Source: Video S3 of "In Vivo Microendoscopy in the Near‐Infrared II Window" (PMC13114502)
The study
The authors build a thin side-viewing endoscope (GRIN lens plus prism) that records near-infrared II fluorescence from inside the rectum of living, anaesthetised mice, and use it to image the rectal wall and tissues beyond it, including lumbar lymph nodes, without surgery.

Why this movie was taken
It is part of the work on drainage from tumours. BALB/c nude mice carried two subcutaneous 4T1 breast tumours, one in the abdominal region and one near the anus. Seven days after inoculation, CTTIC nanofluorophores (about 60 nm) were injected into the tumours; imaging began 15 min later. Single panel, wide-field, no optical sectioning: a lumbar lymph node seen through the rectal wall. Blue shows CTTIC fluorescence (excitation 915 nm, emission 1100-1400 nm), brighter where there is more signal. Exposure 100 ms, about 10 frames per second; printed clock 0.0 to 6.0 s. Scale bar 200 µm.

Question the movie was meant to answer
Does the tumour-injected tracer move within the lumbar lymph node over a few seconds, and if so, where, in what direction and how steadily?

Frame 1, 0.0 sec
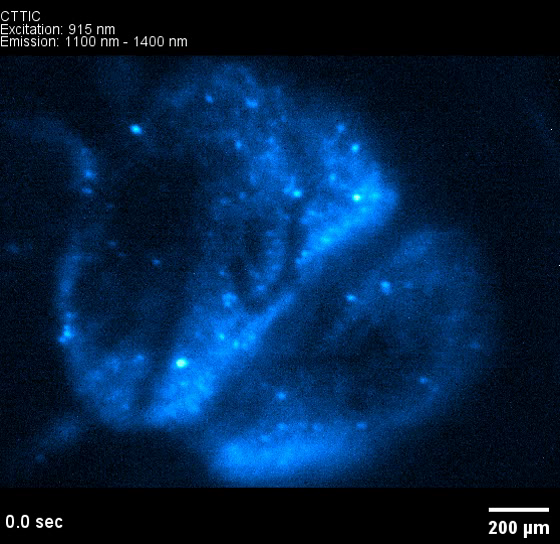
A lymph node draining a tumour is filtering lymph that carries injected nanoparticles. In lymph nodes generally, afferent vessels empty into the subcapsular sinus beneath the capsule; lymph then percolates through trabecular and medullary sinuses, past macrophages that capture particles, and leaves by efferent vessels. Particles of about 60 nm enter lymphatics readily but are largely too big for the fine conduits that feed the lymphocyte-packed parenchyma, so they should stay mostly in the sinuses.

CTTIC has already reached this node at least 15 minutes after injection, and its distribution fits that plan. Tracer fills bands along the margins and leaves darker interiors, probably lymphocyte-rich parenchyma. An oblique dark cleft separates two rounded compartments, either lobes of one node or neighbouring nodes; the upper one holds more signal, including a patchy meshwork that may be branching sinuses. Without optical sectioning, overlapping depths blur these assignments.

Bright puncta stud both compartments. They could be tracer-laden macrophages, particle clusters stuck to sinus walls, or clusters and labelled cells drifting in lymph. One frame cannot separate these. The next six seconds test this: carried puncta should travel along sinus paths, captured ones should hold still, and breathing or gut motion should shift everything together.

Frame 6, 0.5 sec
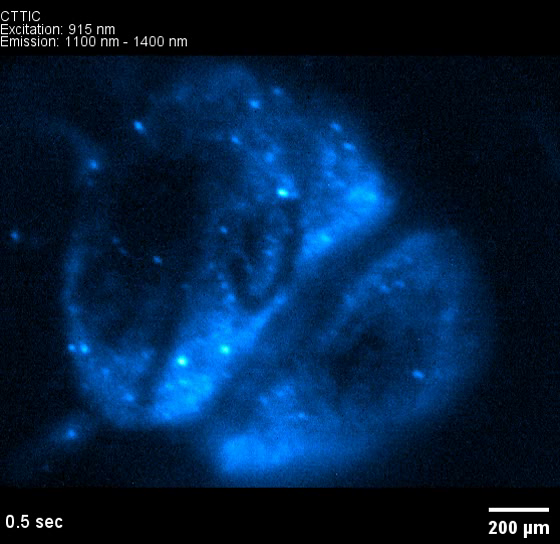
Over this half second the node's two populations of tracer begin to separate. The marginal bands and meshwork keep their shape, which fits a large pool of CTTIC filling the sinuses or held by cells there. Many puncta also keep their places, including isolated ones in both compartments, as captured particles or tracer-laden macrophages would.

One cluster appears to travel. On the outer margin of the upper compartment, opposite the cleft, it moves along the band toward the compartment's narrow pole, where a straight tracer-bearing strand meets the node from outside. It separates into two puncta that cover roughly 80 and 40 µm, about half of the slower one's advance being local shift of the margin. A marginal punctum farther from that pole, and one in the dark interior, drift 10-20 µm the other way, so the tissue may be lengthening along its margin as well. Lymph carrying clumps or labelled cells along the subcapsular sinus is still a likely cause.

Elsewhere, puncta brighten or fade nearly in place, independently of neighbours. They may be crossing the focal depth or overlapping other particles; a shared focus change would not explain this alone. No node-wide flow direction is evident yet.

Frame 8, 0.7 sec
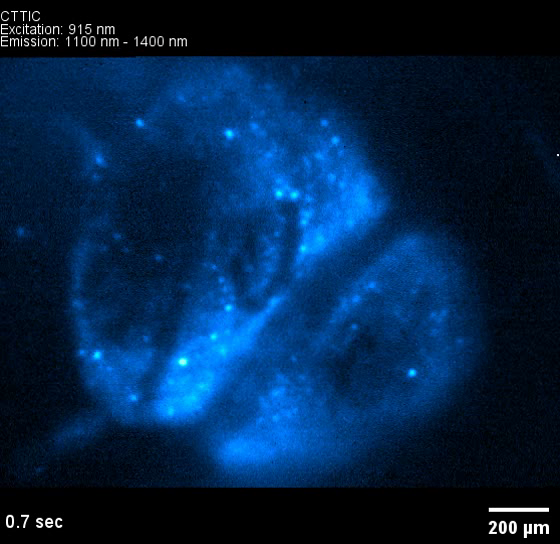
The whole node is now being displaced by the living body around it. At 0.6 s puncta across both compartments smear sideways in a brief jolt, and the outer flanks draw inward by about 20-40 µm while the centre barely shifts. That fits breathing or rectal motion squeezing or tilting the tissue, though a change in depth could shrink the image similarly.

Against this motion, several puncta stay anchored. The brightest one in the upper compartment and the faint trio in its dark interior hold their places, as captured particles or laden macrophages would. The marginal pair continues toward the narrow pole and its straight outer strand, outrunning the inward shift of the neighbouring tissue by only about 20 µm. In the lower compartment, puncta beside the cleft rearrange across the jolt; two could have travelled along it, but they lie so close together that swapped identities are as likely, so sinus flow there is only possible.

The isolated punctum in the lower compartment is lost in the jolt and returns at 0.7 s displaced about 20 µm, in the same direction as its flank. It is therefore probably the same held particle carried by tissue, although one lost frame keeps the identity uncertain.

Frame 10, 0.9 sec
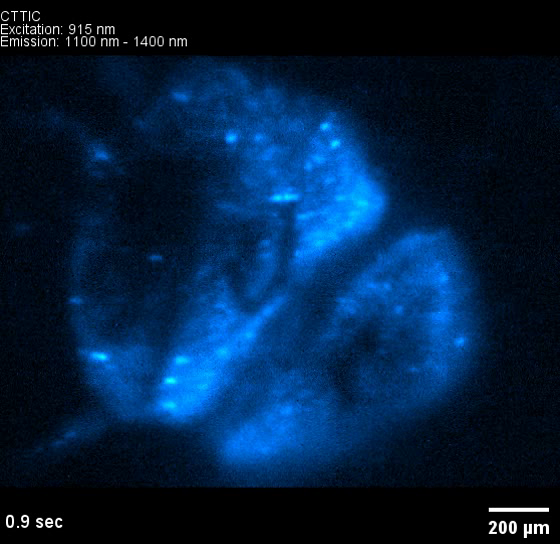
The body around the node suddenly jolts it. For the first tenth of a second the sinus bands and most puncta hold their places. By 0.9 s puncta in both compartments are stretched along the same axis, whichever way their sinus or margin runs. That is fast tissue motion, perhaps 200-300 µm/s within one exposure, probably from breathing or the rectal wall rather than lymph.

The node also seems to tilt or shift in depth. The outer band of the lower compartment becomes much brighter, by roughly half in a tenth of a second, while the bright punctum inside that compartment dims and the trio in the upper compartment's dark interior is down to one clear member. So broad and abrupt a gain during a jolt suggests tissue coming into focus rather than tracer delivered by lymph. The faint glow around the upper compartment at 0.7-0.8 s, now gone, extends well beyond the node, so its loss says nothing about drainage.

Just before the jolt, the marginal pair and the puncta beside the cleft made no clear advance, so sinus flow there was intermittent, or partly tissue motion and mistaken identities. Tracer-filled bands persist, as expected of a retained sinus pool.

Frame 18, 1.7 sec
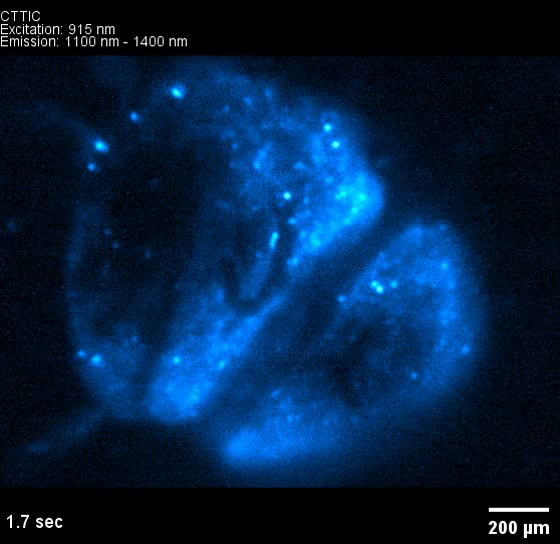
Within the upper compartment, lymph now appears to carry a tracer punctum along a defined channel, the clearest transport so far. As the jolt ends, the punctum separates from the bright anchored one and travels along the narrow strand beside the dark cleft in that compartment's interior, toward the oblique cleft. It covers roughly 120 µm in 0.7 s, about 170 µm/s on average, always in one direction. It nearly stalls from 1.3 to 1.5 s, when a further jolt smears puncta across the node, and then moves on. Its anchored neighbour barely shifts over the whole run, so tissue motion cannot explain this. The speed also excludes cell crawling; a clump or labelled cell adrift in a sinus is likely. The streak I attributed to jolting there probably also contained this second object.

On the outer margin, the pair that had been moving toward the narrow pole is now almost stationary, so flow does not run at the same time in both places. Elsewhere, a cluster brightens in the lower compartment and holds its place as separate puncta, perhaps lodged or newly in focus. The dark interior's faint trio is visible again, supporting a depth shift earlier.

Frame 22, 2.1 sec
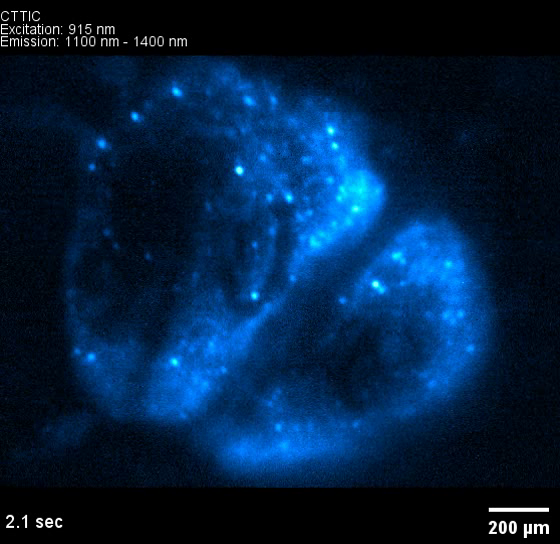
Lymph keeps carrying the punctum along the upper compartment's inner strand toward the oblique cleft, while captured tracer nearby stays put. By 2.0 s it has advanced another 65-80 µm, at roughly 210-260 µm/s. It passes within about 50 µm of a fainter punctum in the same strand that shifts only a few micrometres, so the strand itself is not sliding and a narrow sinus with flowing lymph is likely.

In the last tenth of a second, many puncta change at once across both compartments, with little change in outline. One appears at the strand's far end, about 120 µm on and in line with the path, but linking it to the same object would require over 1 mm/s. A bright punctum also appears in the upper meshwork as the anchored one dims, and a cluster appears in the lower compartment. A depth change, a brief surge in flow or skipped frames could explain this, so the link is possible but insecure.

The outer-margin puncta, the dark interior's faint trio and the lower compartment's close pair survive the change nearly in place. That is expected of tracer held by macrophages or sinus walls, though so short a time cannot separate held particles from paused ones.

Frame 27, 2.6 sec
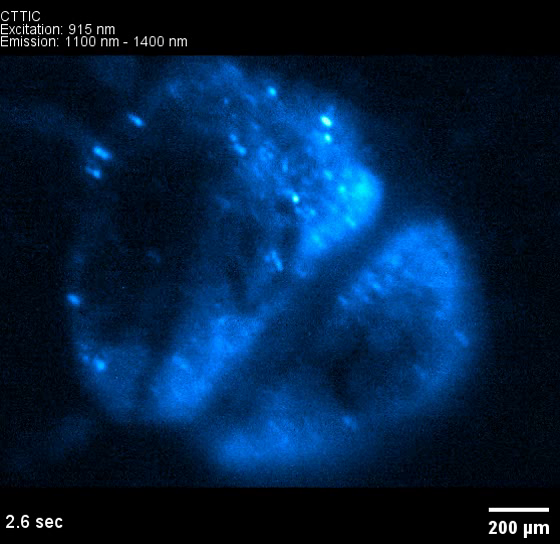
The node is caught between two body-driven jolts, and tracer in the inner strand appears to stop and turn back. At 2.2 and 2.6 s puncta in both compartments smear along nearly the same oblique axis and many dim. Counting the jolts at 0.6, 0.9 and 1.4-1.5 s, they come about every half second on average, somewhat faster than the 75-97 breaths per minute reported for mice under isoflurane [PMC4858227]. Breathing is a likely driver; rectal movement could contribute.

From 2.3 to 2.5 s nearly every traceable punctum holds its place to about 10-20 µm. The anchored punctum and the lower compartment's close pair survive the first jolt, supporting retention by macrophages or sinus walls. Along the lower compartment's far margin, puncta brighten nearly in place, probably moving into focus.

In the inner strand, a bright punctum stays at the far end through 2.2 s. After the jolt one of similar brightness lies about 65 µm back along the path, pauses, and by 2.6 s has moved back again. Fainter puncta in the same strand keep their places. If it is the same object, the lymph carrying it toward the oblique cleft has reversed; the smeared frames leave room for fixed puncta brightening in turn.

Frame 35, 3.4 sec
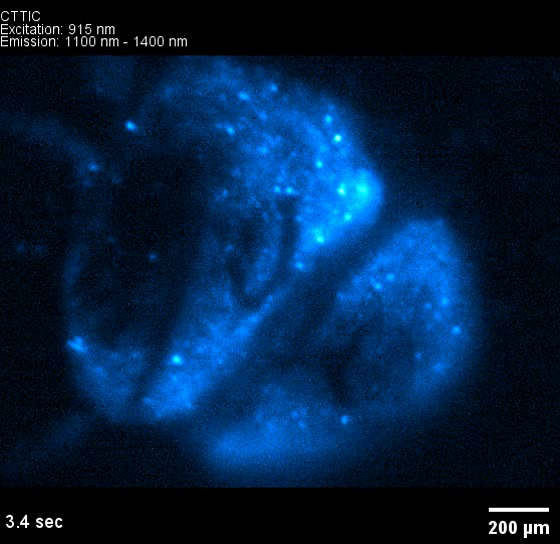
Lymph in the inner strand of the upper compartment now runs the opposite way. From 2.7 to 3.1 s a punctum moves step by step away from the oblique cleft toward the bright meshwork, covering about 80 µm at roughly 200 µm/s, and probably another 45 µm during a jolt at 3.2 s. A fainter punctum in the same strand holds within 10 µm to 3.1 s, so tissue motion explains little of this. The retreat continues the one that began by 2.6 s, which makes reversal of a single object along the same channel the best reading. Lymph may slosh as the node is deformed.

The outer margin shows a similar turn. The pair that once slid toward the narrow pole now climbs away from it, toward the curved strand outside the node, by roughly 90 µm between 2.8 and 3.4 s and mostly after 3.1 s. A marginal punctum ahead of it shifts only about 10-15 µm to 3.2 s, and an anchored punctum near the narrow pole barely moves, so flow along the subcapsular sinus is likely, although the fastest step spans the jolt. By 3.3 s the inner-strand punctum cannot be followed.

Two puncta in the lower compartment's far margin and one in the upper dark interior persist nearly in place, supporting capture.

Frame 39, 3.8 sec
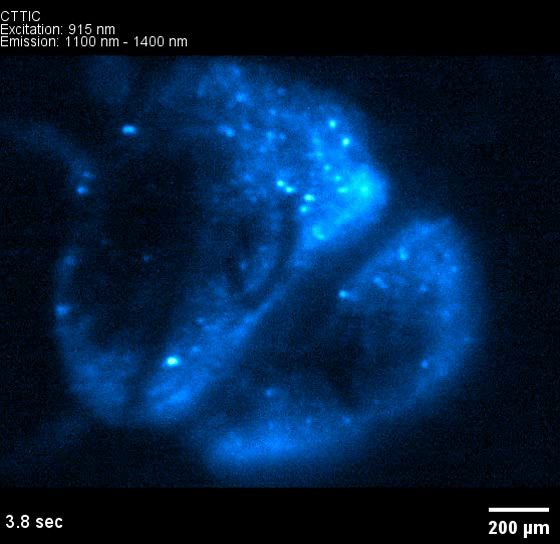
The node is being pulled wider as a whole, while most of its tracer stays fixed to the tissue. From 3.4 to 3.8 s both flanks move outward by about 20-50 µm, the reverse of the earlier squeeze, and at 3.8 s puncta flatten along one axis as another jolt passes, probably from breathing or the rectal wall.

The anchored bright punctum, the inner strand's close pair and the upper dark interior's trio move little beyond the local shift, which supports capture. Several puncta instead appear, brighten or fade in place, including one at the lower compartment's inner edge that then holds still. Depth changes explain this better than delivery by lymph.

On the upper compartment's outer margin, the pair keeps climbing away from the narrow pole toward the curved outer strand, by about 30 µm to 3.7 s beyond its outward shift. This is the direction it took after the turn near 2.8 s, so slow reversed flow in the subcapsular sinus remains plausible. At 3.8 s it dims to a faint spot a little farther along while the next marginal punctum brightens, so the brightness changes owner; nothing jumps between them. Neither direction of inner-strand flow is reinforced.

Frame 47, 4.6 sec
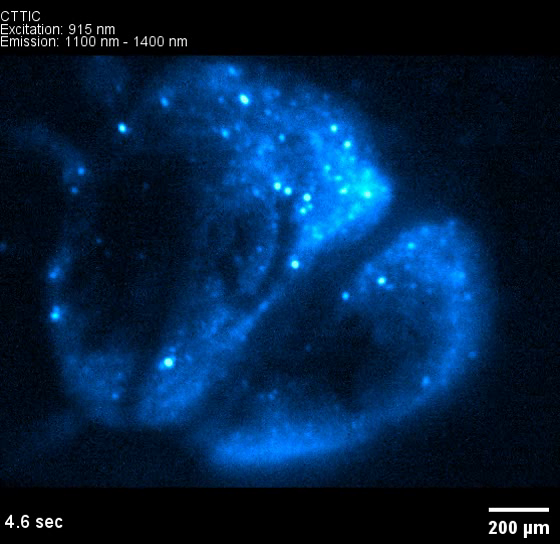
Lymph carries a tracer punctum along the upper compartment's outer margin, past one that stays put. By 4.0-4.1 s a marginal cluster divides into two. One part remains within about 10 µm of its place through 4.6 s; the other climbs toward the curved strand outside the node by roughly 100 µm in 0.6 s, more than half of it across the jolt at 4.3-4.4 s. The margin itself shifts only a few micrometres, mostly outward, so subcapsular flow is likely. It runs opposite to the slide toward the narrow pole in the first second. The dim pair behind reappears and creeps the same way by about 30 µm. On the lower compartment's far margin, a punctum slides about 40-50 µm while a nearby one shifts less, perhaps with the tissue.

The inner strand's close pair and two puncta at the lower compartment's inner edge hold within about 10-20 µm, supporting capture.

By 4.5 s a bright punctum appears on the upper compartment's cleft-facing edge, where only a fainter spot lay at 4.3 s, then stays. It may have lodged there or come into focus. Another near the cleft lasts just one frame, so rapid transit cannot be excluded.

Puncta smear again at 4.3-4.4 s, about half a second after the last jolt; this recurring spacing makes breathing likelier than I earlier allowed.

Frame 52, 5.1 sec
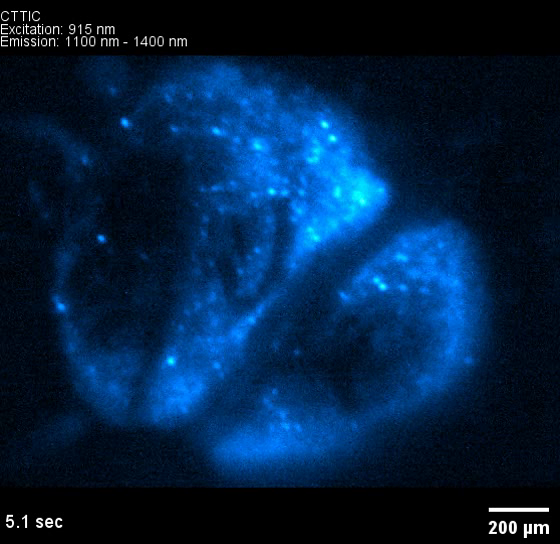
Another jolt squeezes the node, but just before it lymph is probably still carrying tracer along the upper compartment's outer margin. The punctum there keeps moving toward the curved strand outside the node, about 30 µm by 4.7 s, then more slowly, then some 60 µm more by 4.9 s before being lost. It has gone about 200 µm since 4.0 s, at roughly 225 µm/s. The next punctum on that margin shifts only about 15-20 µm from 4.6 to 4.9 s, so pulsed subcapsular flow is plausible, though the last link spans the jolt's start.

At 4.8 s, while neighbours stay sharp and nearly still, a bright punctum appears beside the inner strand for one frame. Rapid transit or a brief focus crossing would both fit.

From 4.9 s puncta smear obliquely and the flanks draw inward by about 20-50 µm. One of the dark interior's trio brightens nearly in place, suggesting a depth shift, while the anchored punctum in the lower strand dims but moves only about 10 µm, supporting capture. The cleft-edge punctum I thought might have lodged fades in place from 4.7 s, so a focus change now seems likelier.

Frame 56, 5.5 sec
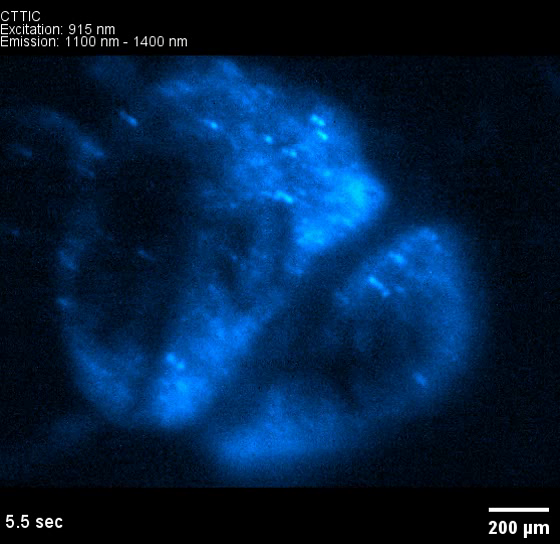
The node is again nearly still between two body-driven jolts, and almost all its traceable tracer is stationary, but lymph in the outer margin carries one faint punctum away from the rest. From 5.1 to 5.3 s the bright pair in the upper compartment's meshwork and the close pair in the lower compartment hold within about 10-20 µm, which supports capture. On the upper compartment's outer margin the brightest punctum also holds within about 10 µm. A fainter one beside it separates and climbs along the band toward the curved outer strand, about 60 µm by 5.3 s and some 85 µm by 5.4 s, near 280 µm/s. By 5.5 s the jolt has blurred it, still farther along. The direction matches the margin transport of the last second, so subcapsular flow continues there in pulses.

Inside the dark regions, tracer comes and goes without travelling. One of the upper trio fades in place, and a punctum in the lower compartment appears at 5.2 s, peaks and is gone by 5.5 s within about 10 µm. Slight tilting or depth change explains this better than delivery by lymph.

At 5.4-5.5 s puncta across both compartments stretch along one oblique axis, some doubling by about 50 µm. Again about half a second after the last jolt, this favours breathing.

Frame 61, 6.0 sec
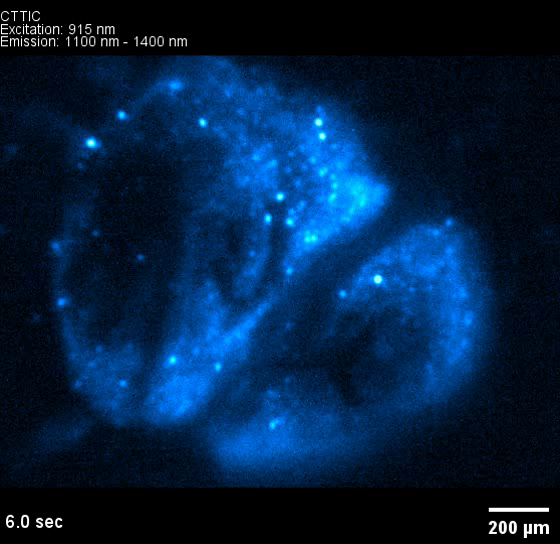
As the last jolt fades, the node settles at a depth where its trapped tracer is well resolved, and one punctum appears to be carried by lymph. From 5.6 s the upper punctum of the inner strand moves toward the oblique cleft by about 60 µm in 0.4 s, slowing from roughly 300 to under 100 µm/s. Its neighbour, some 60 µm away, shifts about 10 µm or less, so pulsed sinus flow is likely, although the first step overlaps the jolt's end. This is the direction of the first run there and opposite to the second. On the outer margin, a bright spot at 5.7 s near the curved strand may be the faint climbing punctum arriving; it then fades almost in place while the held punctum behind it stays.

Elsewhere, tracer holds still, including the brightest punctum in the lower compartment, as captured particles or laden macrophages would. Near the curved strand, one punctum dims as its neighbour, about 140 µm away, brightens, both nearly in place. Such exchanges come from focus and can mimic a jump, but not the stepwise climbs past a fixed neighbour seen lower on the same margin. Over six seconds, the node mainly retains tracer, with brief local transport that changes direction and no steady, node-wide flow.

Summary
The lumbar node filters lymph that carries CTTIC from the tumours. In lymph nodes generally, lymph runs through subcapsular and deeper sinuses, where macrophages capture particles [PMC9251010]. Here tracer fills marginal bands and a patchy meshwork from 0.0 to 6.0 s and leaves the probable lymphocyte-rich interiors dark. That layout persists, as expected of a retained sinus pool. Only the lower compartment's outer band changes lastingly: it brightens abruptly at 0.9 s, probably by tilting into focus.

The body repeatedly moves the node. Jolts smear puncta at about 0.6, 0.9-1.0, 1.4-1.5, 2.2, 2.6, 3.2, 3.8, 4.4, 4.9-5.0 and 5.5 s, on average every 0.55 s. That is near 110 per minute, slightly above the 75-97 breaths per minute reported in mice under isoflurane [PMC4858227], so breathing is the likely source. Tilt or depth change makes many puncta appear or fade in place.

Most traceable puncta stay put, probably held by macrophages or sinus walls. A few travel past fixed neighbours along two routes in the upper compartment, and on both the direction reverses.

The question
Yes, some tracer moves, locally, unsteadily and in both directions. In the inner strand, a punctum runs about 200 µm toward the oblique cleft from 1.0 to 2.0 s. It, or a similar one, runs back from 2.3-2.6 to 3.2 s, and another moves toward the cleft by 60 µm from 5.6 to 6.0 s. Along the outer margin, a pair slides toward the narrow pole before 0.9 s, partly with the tissue, and almost stops until about 2.1 s. It climbs toward the curved outer strand from 2.8 to 4.0 s. Single puncta then run the same way from 4.0 to 4.9 s (about 200 µm) and from 5.1 to 5.4 s (about 85 µm). Speeds during clear runs are roughly 150-300 µm/s. Fixed puncta beside both routes barely move, so tissue motion cannot account for the main runs. Most other tracer does not travel, and no node-wide direction emerges. The links across jolts, especially at 2.1-2.6 s, are less certain, and evenly spread tracer could flow unseen.

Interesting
Isolated puncta persist inside the upper compartment's dark interior, in a similar arrangement at 0.0, 4.6 and 6.0 s. They could be tracer-laden cells in the parenchyma, or particles in sinuses above or below it. I am confident of persistence, not location. Sectioning the node and staining for CD169, F4/80, CD11c and LYVE-1 would separate these.

Both routes turn round between about 2.1 and 2.8 s, although jolts come every half second. Single runs last longer than one jolt interval, so breathing alone probably does not set the direction. The flanks draw in early and move out from about 3.4 s, so a slower deformation, a lymphatic contraction or disturbed outflow near a tumour could drive the reversal. My confidence in the cause is low. Faster imaging synchronised to respiration, with a brief ventilator pause, would test it.

Faint tracer-bearing strands join the upper compartment's outer side at two places, a curved one and a straight one at the narrow pole; the straight one holds a punctum at 0.1-0.5 s. They may be afferent or efferent lymphatics. I am moderately confident that they are vessels, but margin transport runs toward each at different times, so it does not reveal which carries lymph in. Imaging first arrival after injecting each tumour with a different dye, then staining for LYVE-1 and podoplanin, could identify them.

